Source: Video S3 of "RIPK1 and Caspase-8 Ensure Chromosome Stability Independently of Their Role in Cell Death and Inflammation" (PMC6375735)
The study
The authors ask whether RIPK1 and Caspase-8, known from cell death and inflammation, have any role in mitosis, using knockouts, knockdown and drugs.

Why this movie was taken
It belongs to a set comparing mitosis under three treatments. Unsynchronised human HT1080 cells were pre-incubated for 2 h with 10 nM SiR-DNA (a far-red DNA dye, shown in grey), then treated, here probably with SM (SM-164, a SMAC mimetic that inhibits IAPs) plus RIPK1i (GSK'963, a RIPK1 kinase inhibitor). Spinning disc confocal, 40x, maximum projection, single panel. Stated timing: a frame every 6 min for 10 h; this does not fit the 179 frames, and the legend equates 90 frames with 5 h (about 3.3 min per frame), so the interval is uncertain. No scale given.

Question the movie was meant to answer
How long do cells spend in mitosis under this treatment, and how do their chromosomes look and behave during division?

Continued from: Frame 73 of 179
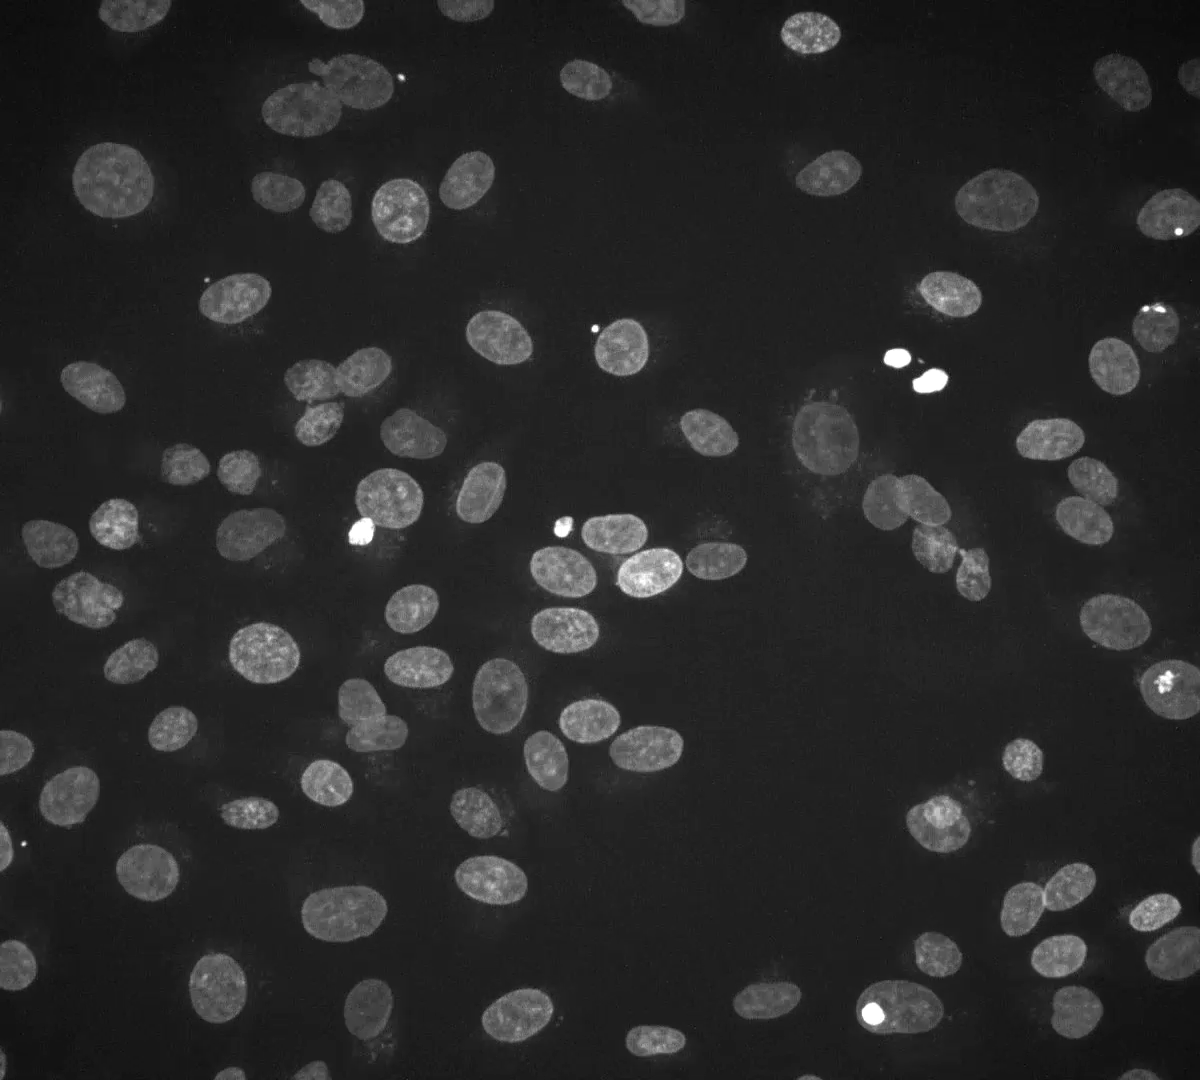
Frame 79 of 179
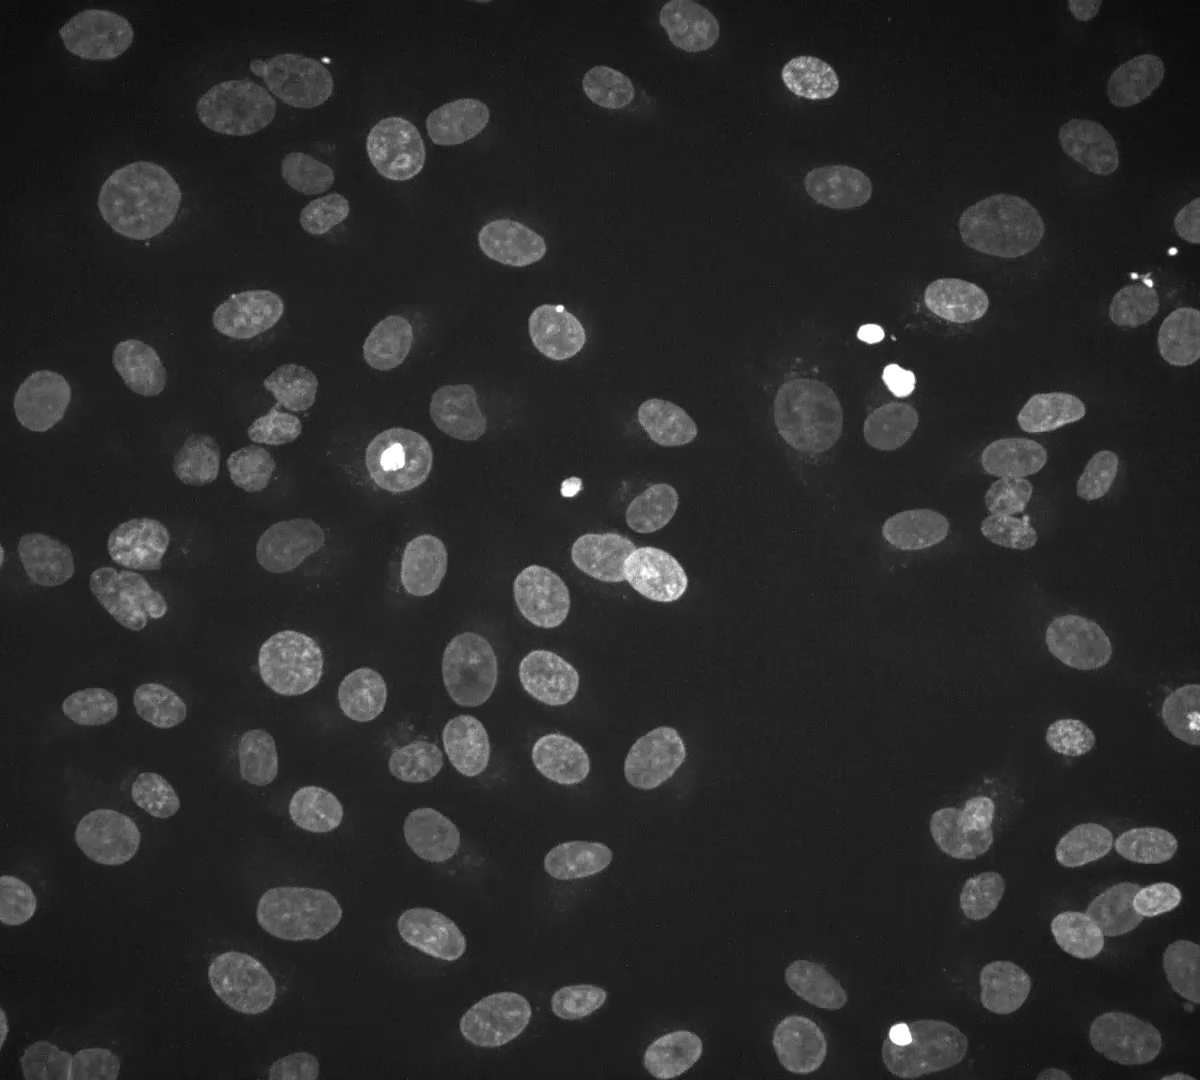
Again no cell visibly enters or completes mitosis. The lull now spans ten frames, about 33 or 60 minutes, but chance clustering in this small unsynchronised population could still explain it, so it does not show a G2 block. Cells that divided earlier are spending this time in early interphase. The threaded pair remains two separate mottled nuclei, and the necked division's daughters stay close together, still uneven in outline.

The doubtful neighbour has spread and is now wider than either threaded daughter, with a notched margin and still no sister, in keeping with retained DNA. The edge nucleus keeps several lobes joined in one outline, the shape expected if an envelope re-formed around chromosomes that had been pulled apart and then recoiled.

Elsewhere, two dim overlapping nuclei cross and part by frame 76, so they belong to separately moving cells or were never joined. One dead remnant moves from beside its nucleus to over it by frame 78, consistent with being carried by that cell. The bleb or micronucleus persists. I see no clear new death.

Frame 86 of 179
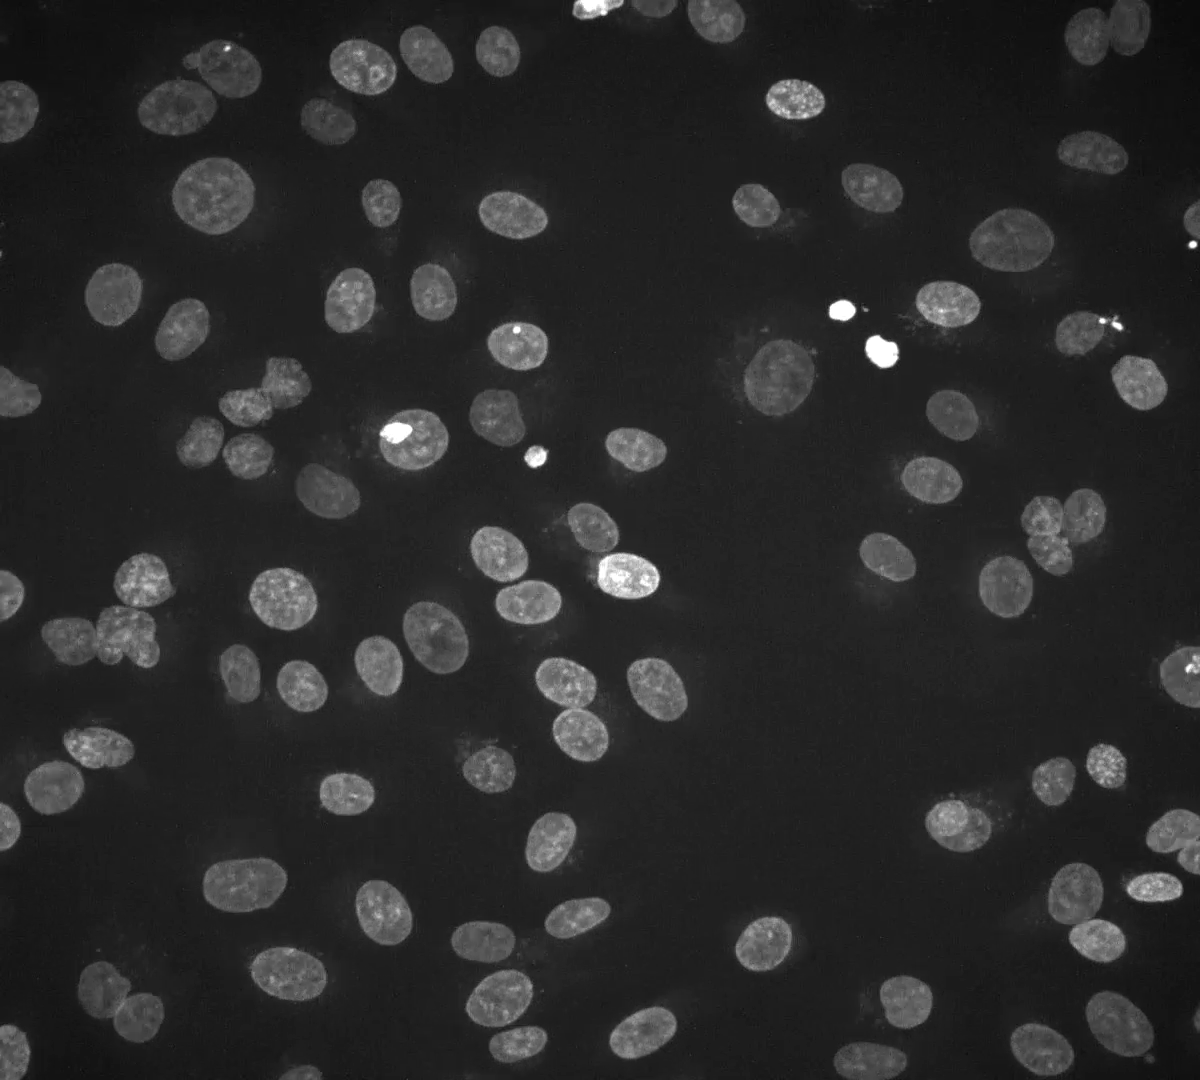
No cell enters or completes mitosis, so the gap since frame 69 is 17 frames, about 57 or 102 minutes. The brightest nucleus, in the central group, is a tempting prophase candidate but probably is not one: its signal has risen steadily since about frame 46, its texture is no coarser, and no separate chromosomes appear. Its overlapping neighbour has moved away, so superposition does not explain the brightness either. Gradual dye loading fits best, perhaps with compact chromatin; a true prophase here, as in the threaded cell at frame 56, gained its bright rim and condensed within a frame or two.

An intensely bright, ragged body at the field margin in frame 86 could be mitotic chromosomes or a dead remnant.

The tapered nucleus and its probable sister have swung side by side, favouring mechanical distortion over a fixed chromatin link. The multi-lobed nucleus stays lobed, so its abnormal shape is lasting. The remnant over one nucleus shifts to its edge while keeping pace with it, consistent with adhesion or engulfment.

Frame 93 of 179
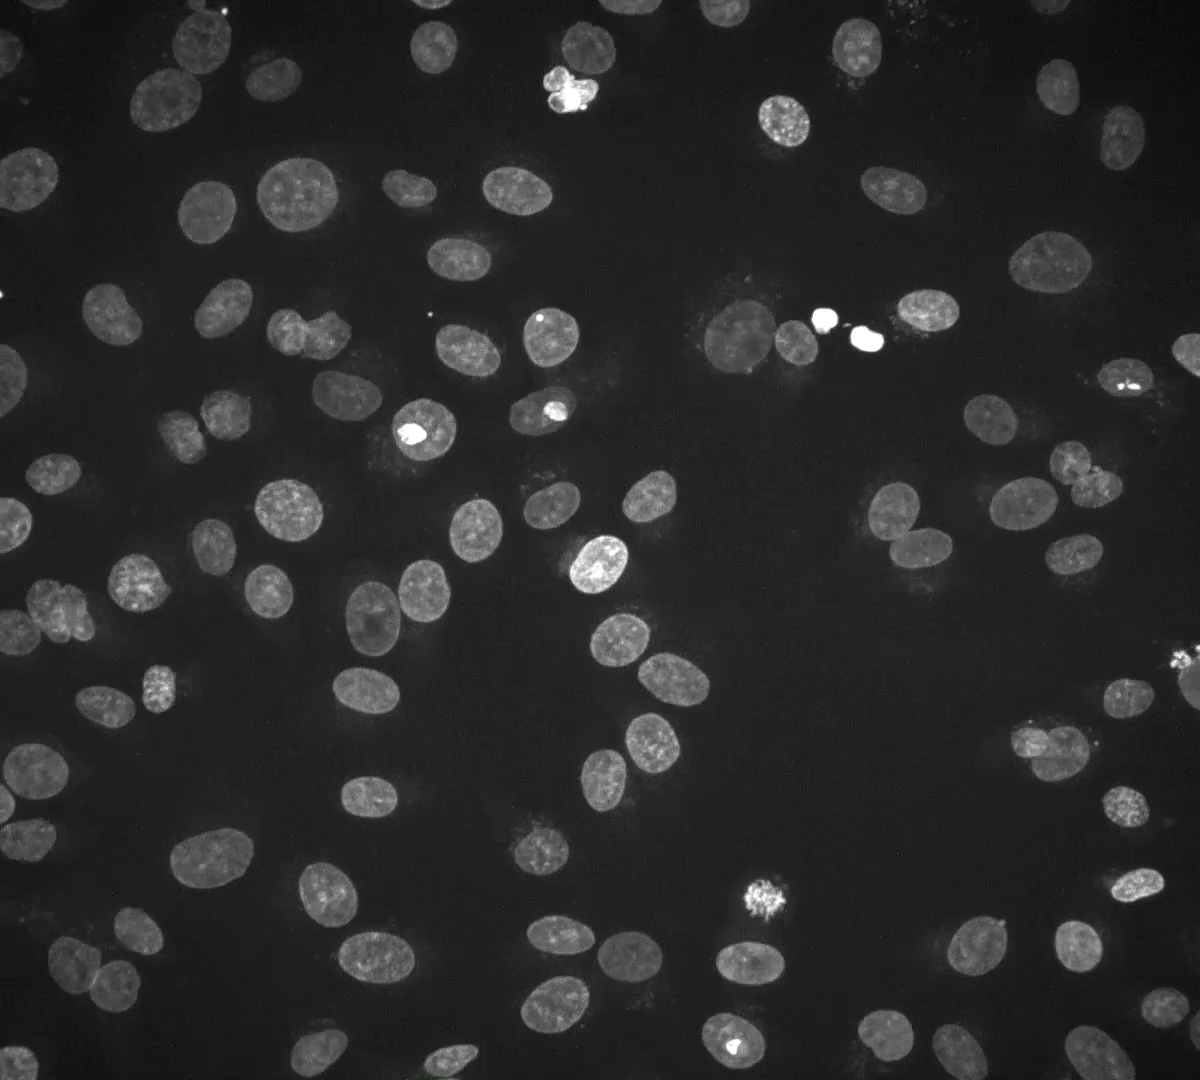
The lull in mitotic entry ends with two cells breaking down their nuclear envelopes almost together. In the open area below the central group, an interphase nucleus gains a bright rim at frames 87–88, shows coarse prophase chromatin at 89, is condensed by 90 and a spiky chromosome rosette by 91. At 93 it is still in prometaphase, with chromosome arms splayed outward and no clear metaphase plate. Only about four frames (13 or 24 minutes) after prophase, this is not a delay. The second, at the field edge, is in prophase at 88 and a condensed chromosome mass at 89–90, but it leaves view by 93, so its outcome is lost.

The bright central nucleus stays intact, its patchy chromatin no more condensed than before, which fits dye loading or stable compaction.

The ragged marginal body is a cluster of smooth globules, probably an apoptotic nucleus that moved in, its death unseen. The isolated pyknotic remnant reaches a dim nucleus, which narrows and elongates beside it, consistent with uptake or just crowding.

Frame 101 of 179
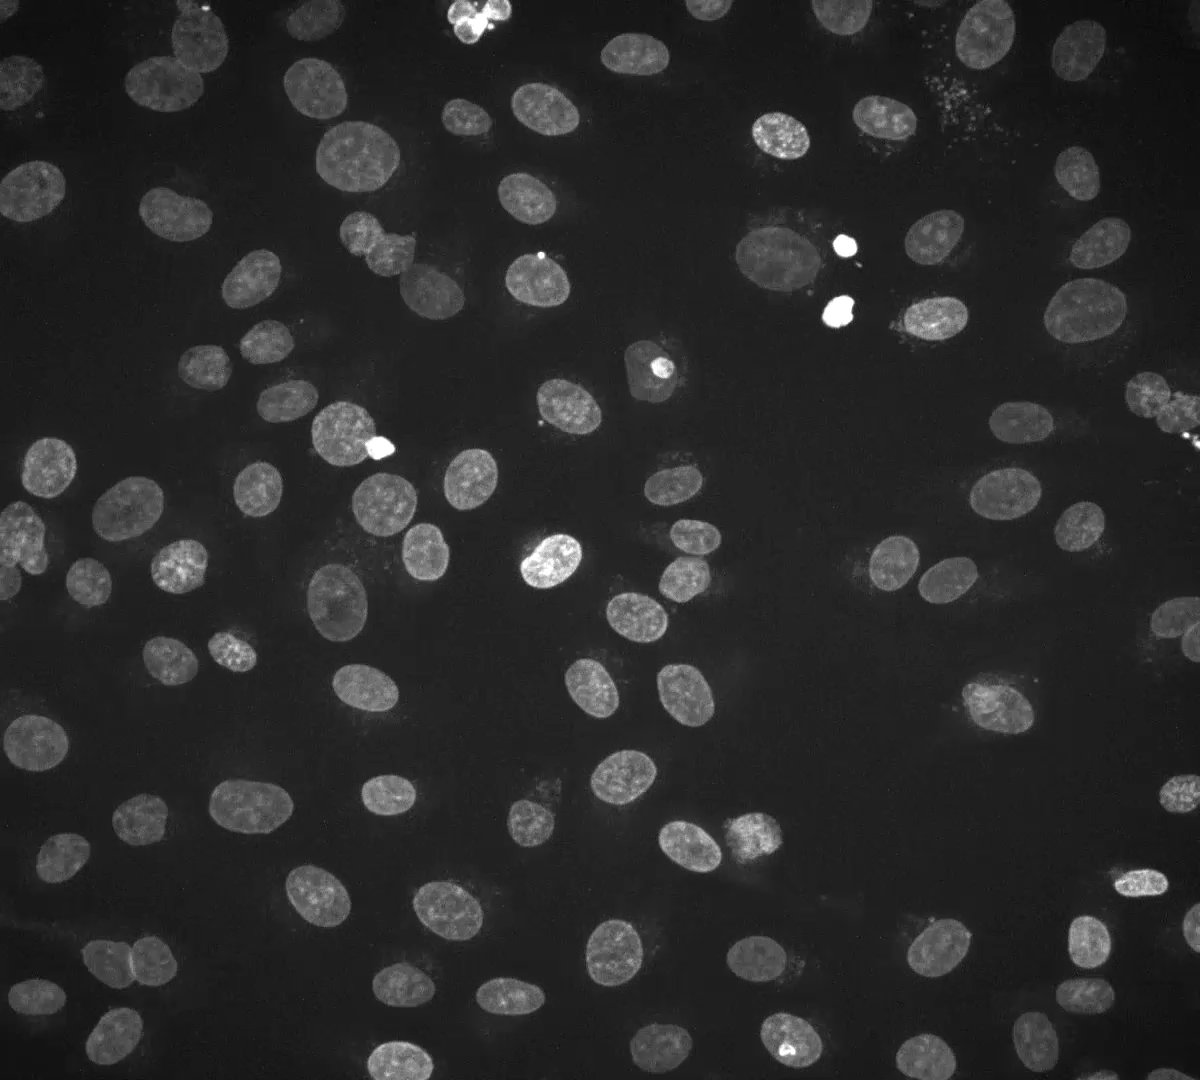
The cell in the open area below the central group satisfied its checkpoint and began anaphase, but its chromosomes were too tightly linked to part. Its rosette, still ragged at frames 94–95, was at 96 two bright masses pulled apart with many parallel strands of chromatin running between them. By 97 the masses had snapped back into one compact body, and from 98 this dimmed and broadened into a single mottled, uneven nucleus beside a smooth interphase one. Envelope breakdown to anaphase took about 6 frames, 20 or 36 minutes, so there was no arrest. The whole chromosome set seems to be joined, not one fused chromosome. Unresolved sister entanglement would do this, and SiR-DNA with imaging light is known to cause it in other lines, obstructing cytokinesis too (PMC10509460); a drug effect is not excluded. Presumably Cdk1 activity has fallen, so the cell returns to interphase with both sets.

The bright central nucleus remains intact and uncondensed.

A large remnant slid off its nucleus by frame 100 and reached the neighbouring one, so lasting association did not prove engulfment. The smaller remnant still moves with the dim nucleus, now angular, keeping uptake plausible. I see no clear new mitotic entry or death.

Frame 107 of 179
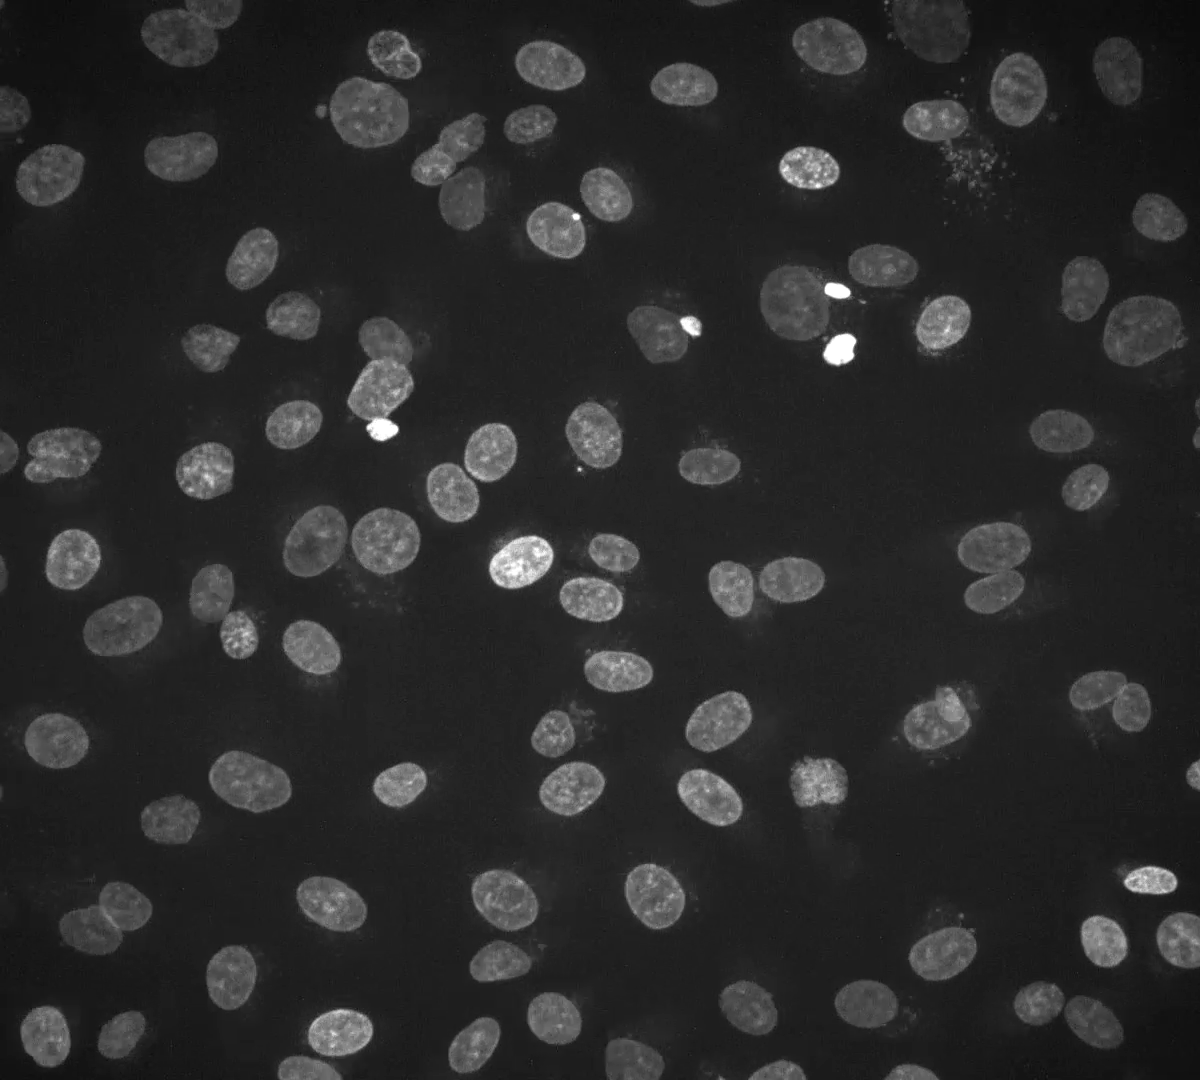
The cell whose anaphase collapsed has re-formed one squarish nucleus with several clefts and lobes. Its DNA signal is about 1.1 times that of the nucleus before mitosis, and no sister has slid out after about nine frames (30 or 54 minutes) of decondensation, so it has very probably kept both chromosome sets. Its nuclear envelope has perhaps closed around poorly gathered chromosomes.

A new cell is preparing to divide. Beside the largest upper nucleus, a smaller nucleus folds at 105 and by 106–107 has a bright rim, a deep cleft and shrinking outline, the same look the threaded cell had just before it condensed. This is probably prophase, with the envelope still intact.

The bright central nucleus stays intact. The multi-lobed edge nucleus, now in full view, still has a small lobe beside a larger, indented one.

Beside the largest upper nucleus, a small, dim DNA body is visible from about frame 104. No division produced it in view, so it is probably a bleb or a previously hidden micronucleus. The remnant over the dim angular nucleus shifts to its edge but stays in contact, consistent with adhesion or uptake. I see no clear new death.

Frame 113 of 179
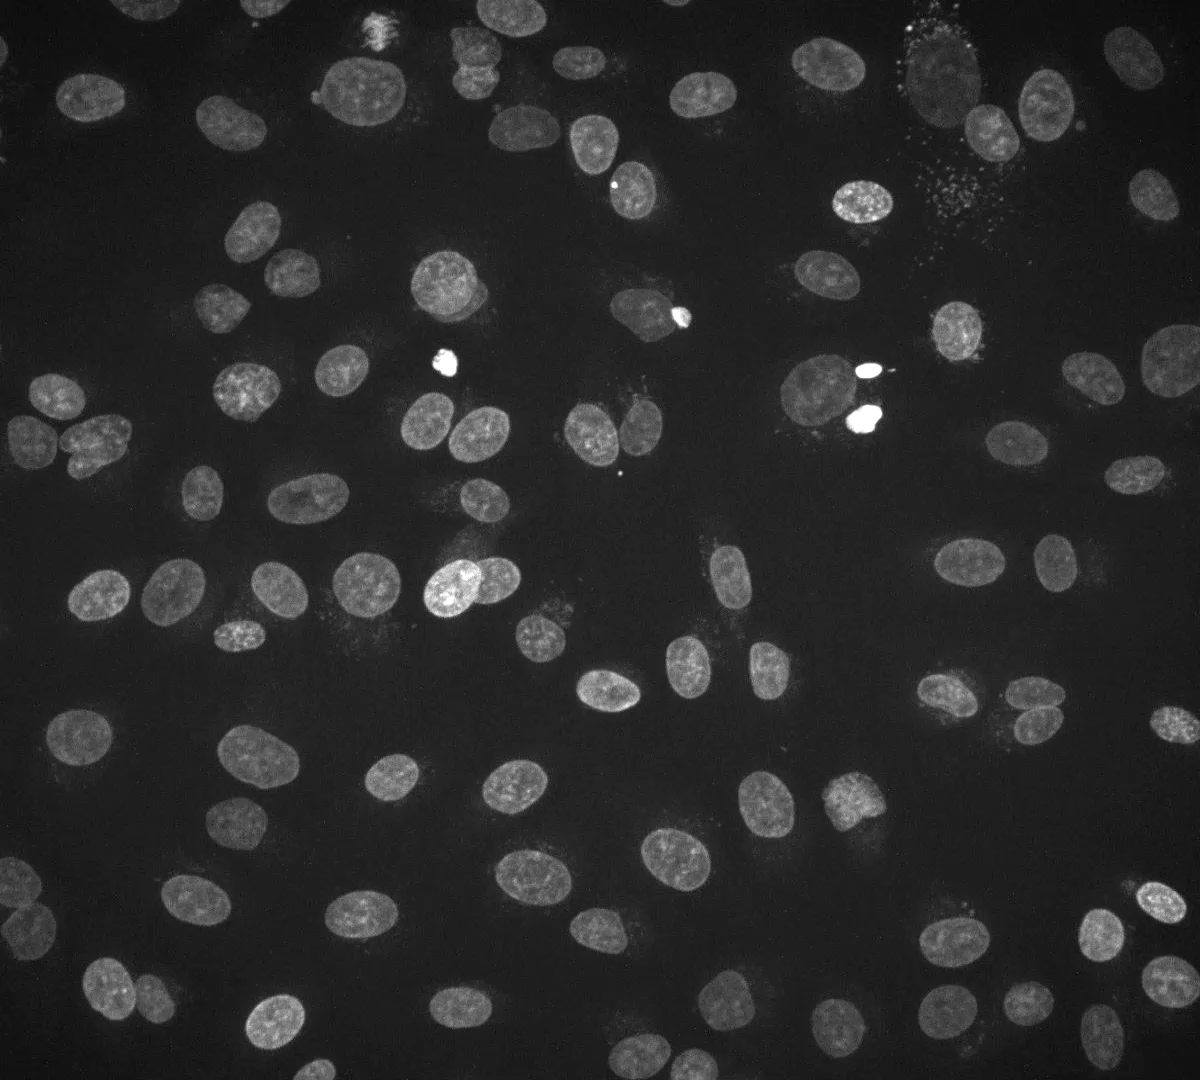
The cell that was in prophase has entered mitosis and is still working to align its chromosomes. Beside the largest upper nucleus, its DNA was a compact, ragged mass by 108, so the envelope had probably broken down, and at 113 it is a streaky, uneven band with arms protruding on both sides: late prometaphase or a rough metaphase, with no separated daughters. Six frames, 20 or 36 minutes, is no longer than earlier mitoses, so delay cannot be claimed.

The sisterless nucleus smooths from a clefted square into a rounder body with one deep notch. It remains single about 15 frames after decondensing, as expected if its bridged anaphase left both chromosome sets in one cell.

The small DNA body travels with the largest upper nucleus, supporting a bleb or micronucleus of that cell. The large remnant drifts free of its neighbour by 113, arguing against engulfment. I see no clear new death.

